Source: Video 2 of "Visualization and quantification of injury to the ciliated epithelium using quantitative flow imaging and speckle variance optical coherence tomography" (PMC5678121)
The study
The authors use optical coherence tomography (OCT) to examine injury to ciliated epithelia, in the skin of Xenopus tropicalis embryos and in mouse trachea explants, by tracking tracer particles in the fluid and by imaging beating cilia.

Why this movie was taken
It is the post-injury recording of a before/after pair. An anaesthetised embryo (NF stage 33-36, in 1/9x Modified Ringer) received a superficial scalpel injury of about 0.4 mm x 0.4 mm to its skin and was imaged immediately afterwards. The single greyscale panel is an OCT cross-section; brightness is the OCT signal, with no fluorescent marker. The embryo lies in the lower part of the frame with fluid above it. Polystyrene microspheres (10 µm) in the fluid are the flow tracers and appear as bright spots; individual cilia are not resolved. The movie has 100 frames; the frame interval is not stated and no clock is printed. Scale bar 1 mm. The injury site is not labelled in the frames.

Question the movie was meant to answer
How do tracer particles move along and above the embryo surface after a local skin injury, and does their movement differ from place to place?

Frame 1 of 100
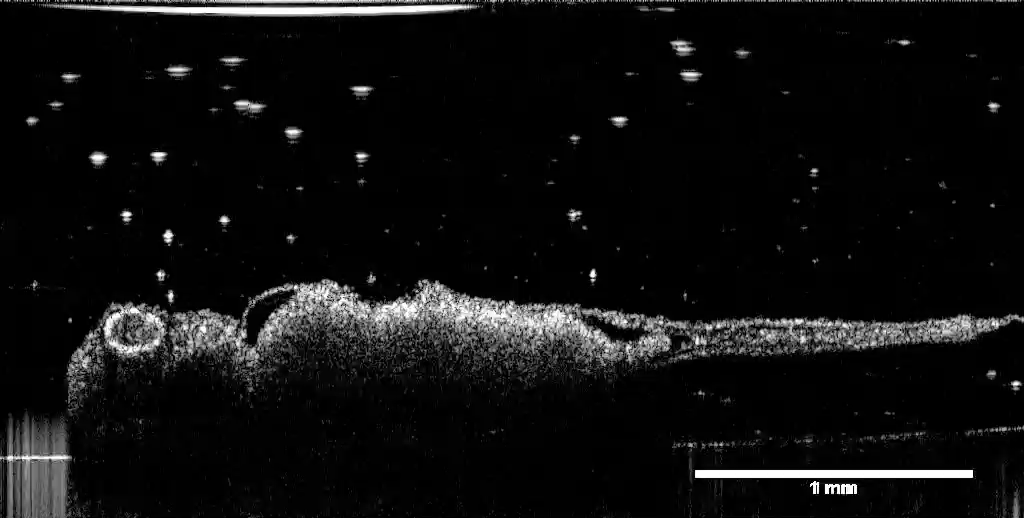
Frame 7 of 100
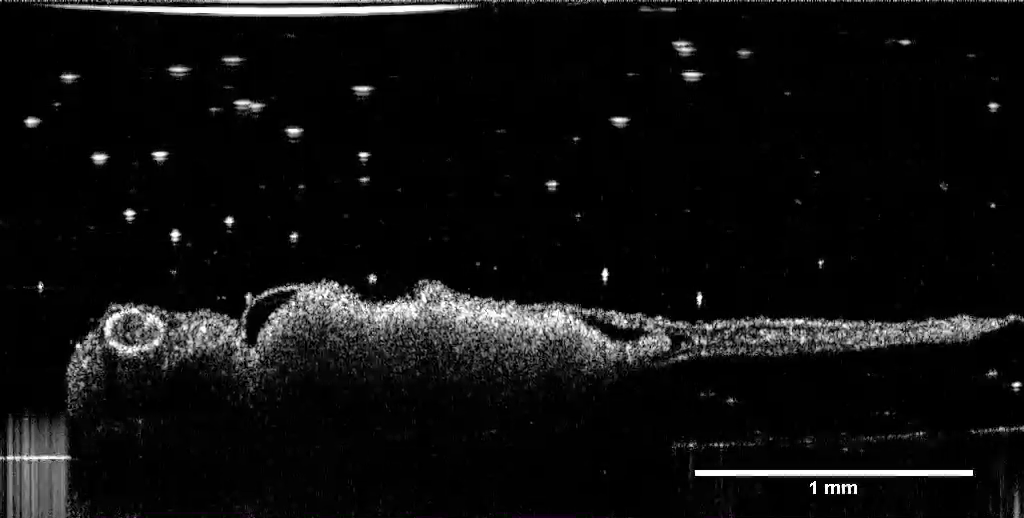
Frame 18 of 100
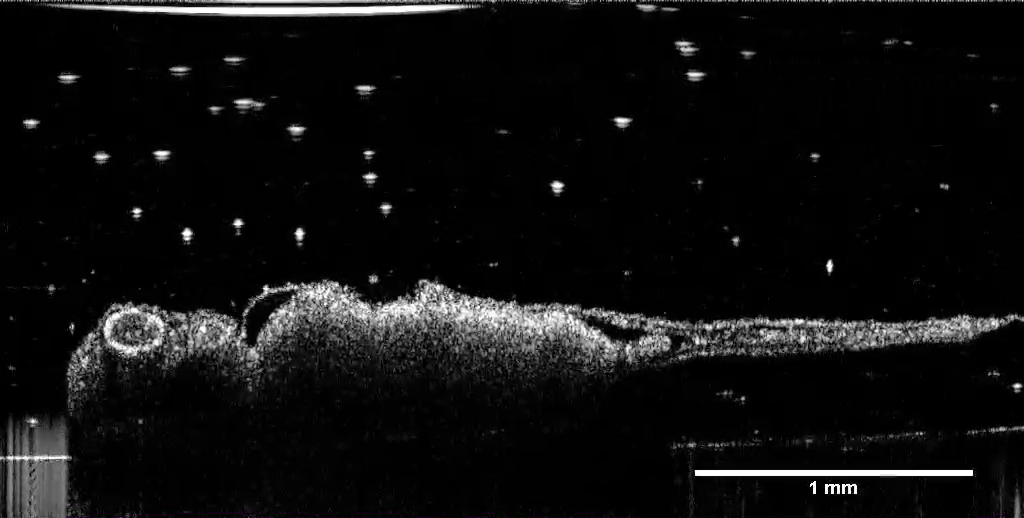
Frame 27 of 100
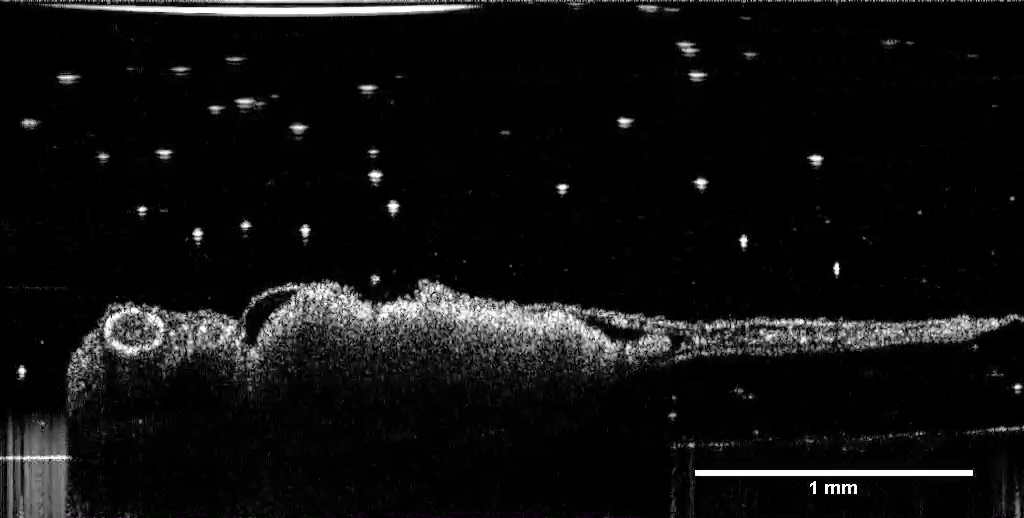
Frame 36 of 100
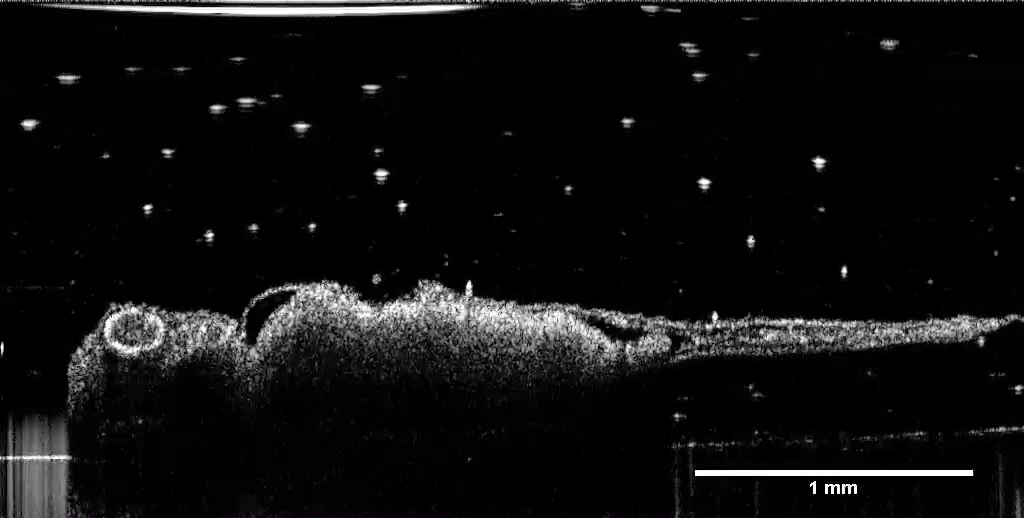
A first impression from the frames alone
The usual speed profile is inverted over the dip: fluid is slowest nearest the tissue. Over the head, rear trunk and tail, tracers near the skin are fastest (about 8-11 µm per frame) and speed falls with height. Over the dip the order reverses. The lowest particle makes about 0.5 µm per frame, a faint one about 100 µm above the floor makes 1-2 (frames 14-52), and tracers at about 160 µm and above make 3-4 (frames 91-99). An unpumped patch dragged along by flow from intact neighbours would behave this way, so the sign of the near-wall shear could serve as a local readout of ciliary loss without resolving cilia. The dip also shelters fluid, so the cause is not settled.

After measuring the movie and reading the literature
Fluid beside one skin wound barely moves
In one frog embryo the water moves fastest right at the intact skin, but over a fresh scalpel wound the only two particles seen near the tissue crawl while those higher up move two to ten times faster, as expected if the wounded patch has stopped pumping.

The weak point comes first. This is one embryo and one movie, and only two independent particles were seen near the floor of the dip. Counted one value per particle, the rise of speed with height over the dip is not significant (rho +0.52, n=8, p=0.19); an earlier significant value counted fragments of the same particles.

What is seen is nevertheless clear. Ciliated skin drives water fastest at its surface. Speed falls with height in 6 of 6 testable columns before injury and 6 of 6 away from the dip after it. Over the dip both near-wall particles crawl, at 0.55 and about 1.4 µm per frame, slower than all 22 near-wall particles elsewhere in the same movie (3.0-10.9). Higher in that column particles make about 3-3.6, then slow again: a hump rather than a simple inversion. The tissue does not drift. If the slower object is tethered, the near-wall evidence falls to one faint tracer. Slowing also spreads upstream: the bulge before the dip carries 3.0-5.2 near the wall, against 7.2-12.4 before injury, without reversal.

The cause is inferred. The paper marks the wound as an indentation, and its speckle-variance data show bright ciliated spots on the trunk before injury and a patch without them after. Speckle in this compressed movie did not show that loss. A Stokes model with a dip of the measured depth separates the options. If the dip were ciliated, fluid 75 µm above its floor would still move at 7.7 of 10 and would flow down the upstream slope. If it were silent to beyond its rims, that fluid would move at 2.0, with a peak near 300 µm and mild upward flow. The movie shows near-stillness and upward flow at the upstream rim (3 of 3 tracks). The match is imperfect: the real fluid is stiller, the real peak lower and the upward flow stronger than modelled, and descent behind the wound is weak. The natural head-trunk groove is a loose control: near-wall particles there were fast before injury (2 of 2) but mixed after it.

So lost pumping is the likely necessary cause, with shelter adding to it; their shares cannot be separated here. The source already reports stagnant flow at the injury and names both causes. Boselli and colleagues describe the same contrast above single nonciliated cells in frog skin. What remains is the height ordering around one larger wound, expected from known hydrodynamics. Its use as a readout of ciliary loss is untested.

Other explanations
1. Shelter alone, cilia intact in the dip: about 5%. For: it is a hollow, and stillness exceeds the flat silent-patch model. Against: a modelled ciliated dip of this depth keeps 7.7 µm/frame and sends fluid down, not up. Natural groove: before injury 2 of 2 independent near-wall particles are fast (7.7 and 11.7; the several 12-13 tracks in a check are fragments of one particle); after injury 8.8 and 10.9, but also 4.1, 3.9 and a four-frame 1.4. It is narrower than the dip, so a loose control.
2. Ciliary loss plus shelter: this is part of the preferred reading. The data cannot apportion the two.
3. Slow object is tethered debris or a mucus-bound cell: about 25% for that object. For: in plane 100 frames, slower than any model. Against: steady 52 µm drift. If it is removed, near-wall evidence falls to ONE faint tracer.
4. Out-of-plane flow: about 5%; both objects stay in the slice for about 37 and 100 frames.
5. Artefact of tracking, compression or drift: about 2%; kymographs and drift check.
6. Dip is not the wound: about 5%. Fig. 2b labels a matching indentation, but from a plane or recording that looks different.

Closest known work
Nearest: PMC5678121 (source, opened) for stagnation at this wound with both causes named. Left as new: only the height ordering, the upward deflection and the model comparison.

PMC7616087, Fluid Mechanics of Mosaic Ciliated Tissues (opened, passages): Xenopus laevis skin, negative shear at cilia tips (about -23 per s) and "above nonciliated cells, there is a shear flow" up to cilium height, then slow decay. Same contrast at the scale of single cell gaps; no wound or patch of several hundred µm.

PMC5510807 (opened, passages): bead speed falls roughly parabolically above ciliated nasal edges; passages read describe no silent patch.

PMC12779159 (opened, search words gave no match): not read enough to exclude a related profile.

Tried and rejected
Fragment-level rank correlation: withdrawn as evidence for the dip, because fragments are not independent; the per-particle version is not significant. My earlier statement that near-wall speeds elsewhere after injury are 7-9 µm/frame is withdrawn: they span 3.0-10.9. Temporal speckle variation at the tissue edge did not separate dip (0.31-0.35) from intact skin (0.23-0.34); compression and passing tracers make it uninformative, but it does not support ciliary loss. Flat-wall model superseded by one with the dip. Static detections in the pre-injury groove (0-2 µm/frame) treated as speckle or lodged debris, not tracers; this is a judgement. Absolute speeds not attempted: frame interval not stated.

